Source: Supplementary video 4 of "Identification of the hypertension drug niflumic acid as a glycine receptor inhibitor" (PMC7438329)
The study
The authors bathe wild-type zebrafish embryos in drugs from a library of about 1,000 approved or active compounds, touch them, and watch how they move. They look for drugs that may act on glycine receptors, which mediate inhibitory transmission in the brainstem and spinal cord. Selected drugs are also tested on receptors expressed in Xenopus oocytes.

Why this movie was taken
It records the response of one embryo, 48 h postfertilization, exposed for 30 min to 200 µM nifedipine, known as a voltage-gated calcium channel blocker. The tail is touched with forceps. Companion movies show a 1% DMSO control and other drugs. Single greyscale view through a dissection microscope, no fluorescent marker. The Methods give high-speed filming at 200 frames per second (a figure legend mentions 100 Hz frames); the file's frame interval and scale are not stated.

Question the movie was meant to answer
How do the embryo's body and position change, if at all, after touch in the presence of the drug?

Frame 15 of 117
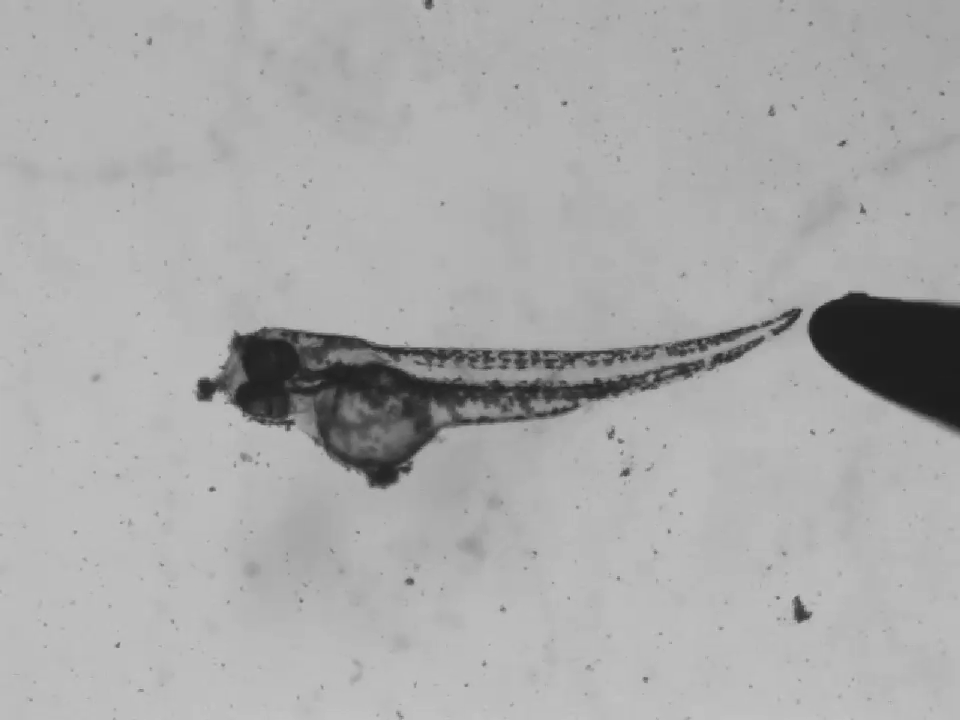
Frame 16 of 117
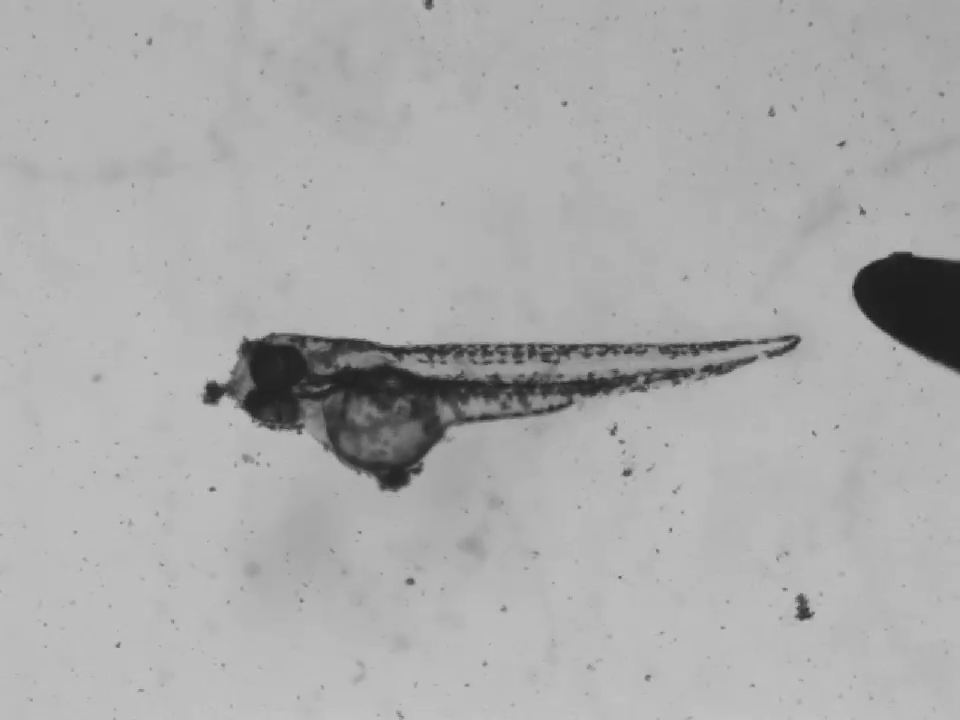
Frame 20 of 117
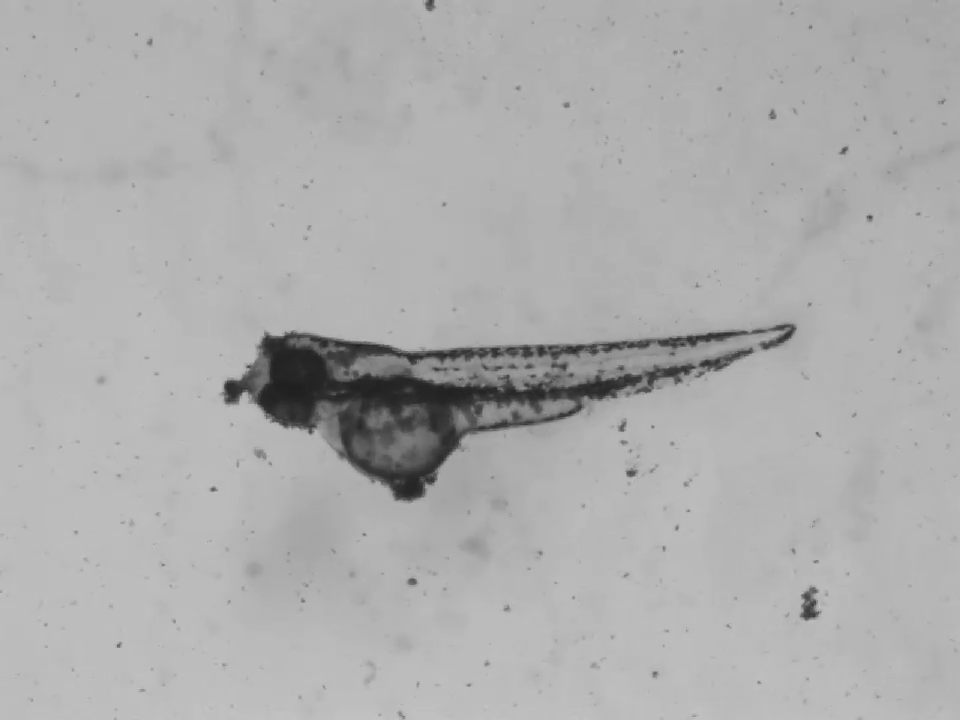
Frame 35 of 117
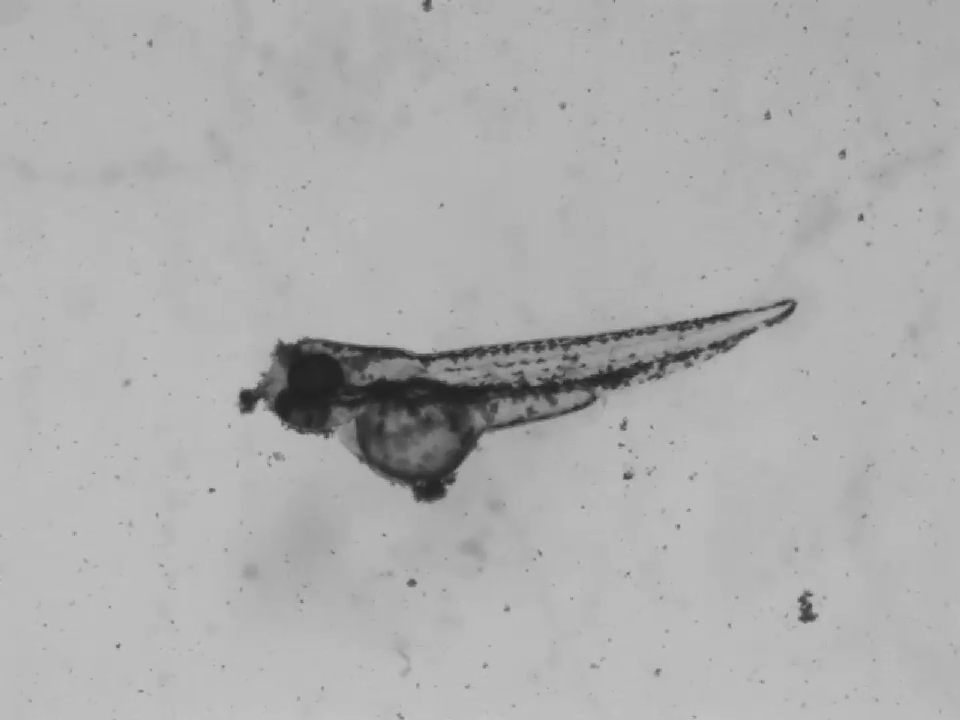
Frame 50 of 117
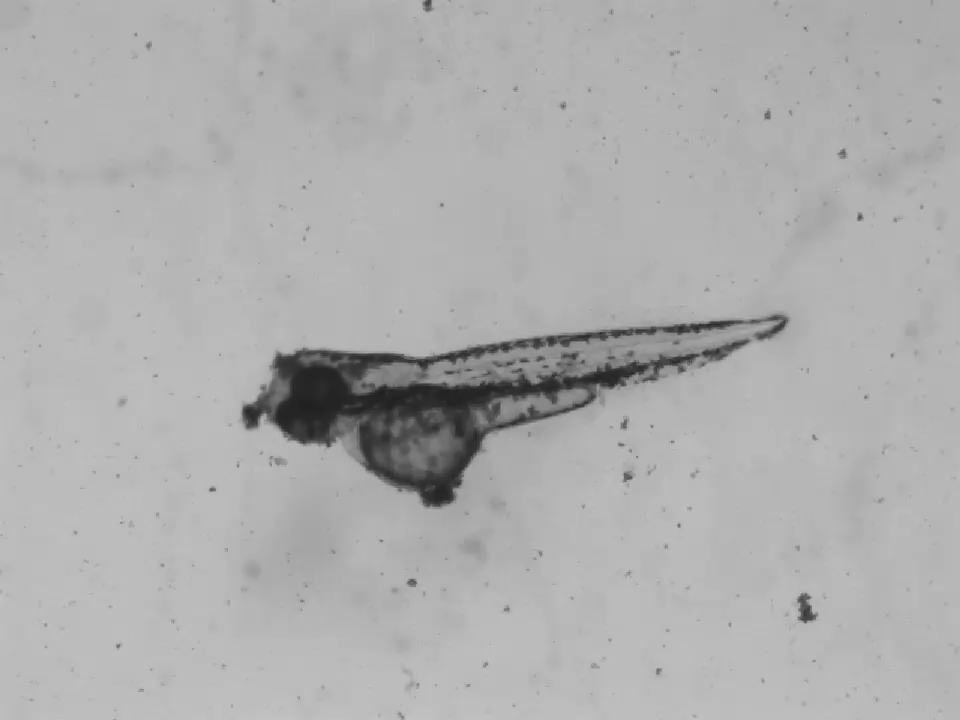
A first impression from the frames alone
Touch evokes a straight-bodied shortening that is held for some thirty frames and then released along the body within about eight. Frames: as the forceps leave, head-to-tail span falls to about 9% below rest by frame 19-20, stays about 9-11% short until about frame 53, then regains about 8% by about frame 61, without a clear C-bend or alternating strokes. The embryo lies obliquely with both eyes visible, so a large left-right bend should partly show as in-plane curvature, yet the trunk stays nearly straight. This favours contraction of both sides over a hidden bend. Knowledge: loss of glycinergic commissural inhibition gives touch-evoked shortening, as in bandoneon mutants. Inference: the plateau and fairly abrupt end suggest a maintained bilateral motor discharge that stops, more than one twitch. Prolonged cholinergic drive or slow muscle calcium clearance remain possible.

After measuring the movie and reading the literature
Picrotoxin fish shortens when touched; paper reports it
In the one embryo filmed, a tail touch is followed by a shortening of about a tenth that lasts about forty frames and ends in front first, but the movie is the paper's own example of picrotoxin-induced shrinkage, not its nifedipine one.

Four things could not be tested: motor nerve output, muscle relaxation after direct stimulation, a dorsal view, and a second picrotoxin embryo. Everything below is one touch in one embryo.

The shortening is there. Head-to-tail span drops from about 627 px to 0.91 of rest by frame 19, creeps to 0.89 at frame 50 and reaches 0.97 at frame 61. It stays below 0.95 for 41 frames; other cut-offs give 35 or 76. Drift and repeated frames do not explain it.

Several details in the first reading need changing. Only the body behind the yolk extension is straight; at the head-trunk junction there is a clear dorsal flexion. The loss is not greatest in front: 7-8% there, 9-16% behind, with part of the latter possibly tilt. Release is front-first. The posterior body is still 5% short at frame 116, and the anterior part shortens again near frame 77 without a touch. Trunk depth rises as a contracting body should, but does not fall again with recovery, and the fish rolls, so depth is weak support.

The largest correction is the drug. The supplementary PDF is file 1, so this file is Supplementary video 3, 5 mM picrotoxin. Figure 1c shows the same embryo with its mouth and yolk clumps and the blunt probe. The speckled movie in file 5 matches the nifedipine panel and shows its dorsal bend. Nifedipine-based muscle arguments therefore fall away.

Shortening recurs in 3 of 3 other drug movies, weakly in niflumic acid, and not in the control. The long hold recurs in 0 of 3. In strychnine, the shortening is larger in front (9.7% against 5%), and release is not front-first.

The source paper reports touch-evoked shrinkage with a corrugated notochord for picrotoxin and proposes glycine receptor block; bandoneon mutants shorten likewise. The inferred mechanism is thus right in kind and already printed, though not shown by this movie. A maintained discharge is only somewhat favoured: quick anterior release and re-contraction speak for it, slow posterior recovery for a muscle contribution as in accordion mutants. What remains is an unquantified time course in one embryo with a ragged head at an unknown playback rate. I score it low. Several embryos filmed from above and the side at a known rate would decide whether the hold and its uneven release are real features of picrotoxin.

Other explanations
1. Slow muscle relaxation (accordion-like), about 20%. For: bilateral shortening with prolonged contraction in SERCA1 mutants; posterior recovery still incomplete at frame 116. Against: anterior release in about 8 frames and a second shortening. Nifedipine acting on muscle calcium does not apply, the drug being picrotoxin. 2. Tilt or out-of-plane bend as main cause, about 12%, probably a minor contributor. For: roll, slight tail defocus, trunk depth that does not track length. Against: head edges stay nearly as sharp (22-25), and the anterior shortening appears before the roll, with both eye outlines still visible. 3. Dorsal flexion at the head-trunk junction, under 5% as the cause of the length loss: it is present, but the posterior part shortens separately, and by geometry (inference) an 11-degree hinge would shorten the span by well under 1%. It may occur with bilateral contraction, as in strychnine. 4. Push by the probe, under 3%: explains frames 11-14 only. 5. Damaged embryo prolonging the hold, about 15% as contributor: ragged head and clumps from frame 1; it still contracts again.

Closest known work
Nearest: PMC7438329 (source, opened): same movie, same shrinkage, same mechanism proposed; what is left as new is only an unreplicated time course. PMC4925712 (passages opened): bandoneon (glrbb) mutants contract both sides on touch and shorten, with arrhythmic motor output; genetic rather than drug. PMC6130310 (passages opened): bandoneon trunk and tail bilateral contraction; picrotoxin inhibits zebrafish GlyRs in oocytes (abstract); no picrotoxin embryo behaviour in passages read. PMC6497278 (passages opened): glra1 knockouts jerk and pause instead, and the paper says this differs from bandoneon. PMC11395142 (passages opened): accordion SERCA1 mutants shorten with prolonged contraction of muscle origin. PMC1149420 (Hirata 2005, bandoneon): could not be opened, so its time course is unchecked.

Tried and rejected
Tail-tip tracking by template jumped to debris, replaced by mask extent. The first strychnine segment run used a landmark off the fish, redone with the point checked on the picture. Trunk depth as proof of contraction was downgraded, since it does not recover with length. Silhouette area was uninformative under roll. Durations in seconds were rejected, playback rates being unstated. Control span after contact was not used as length. Repeated frames and drift were excluded.

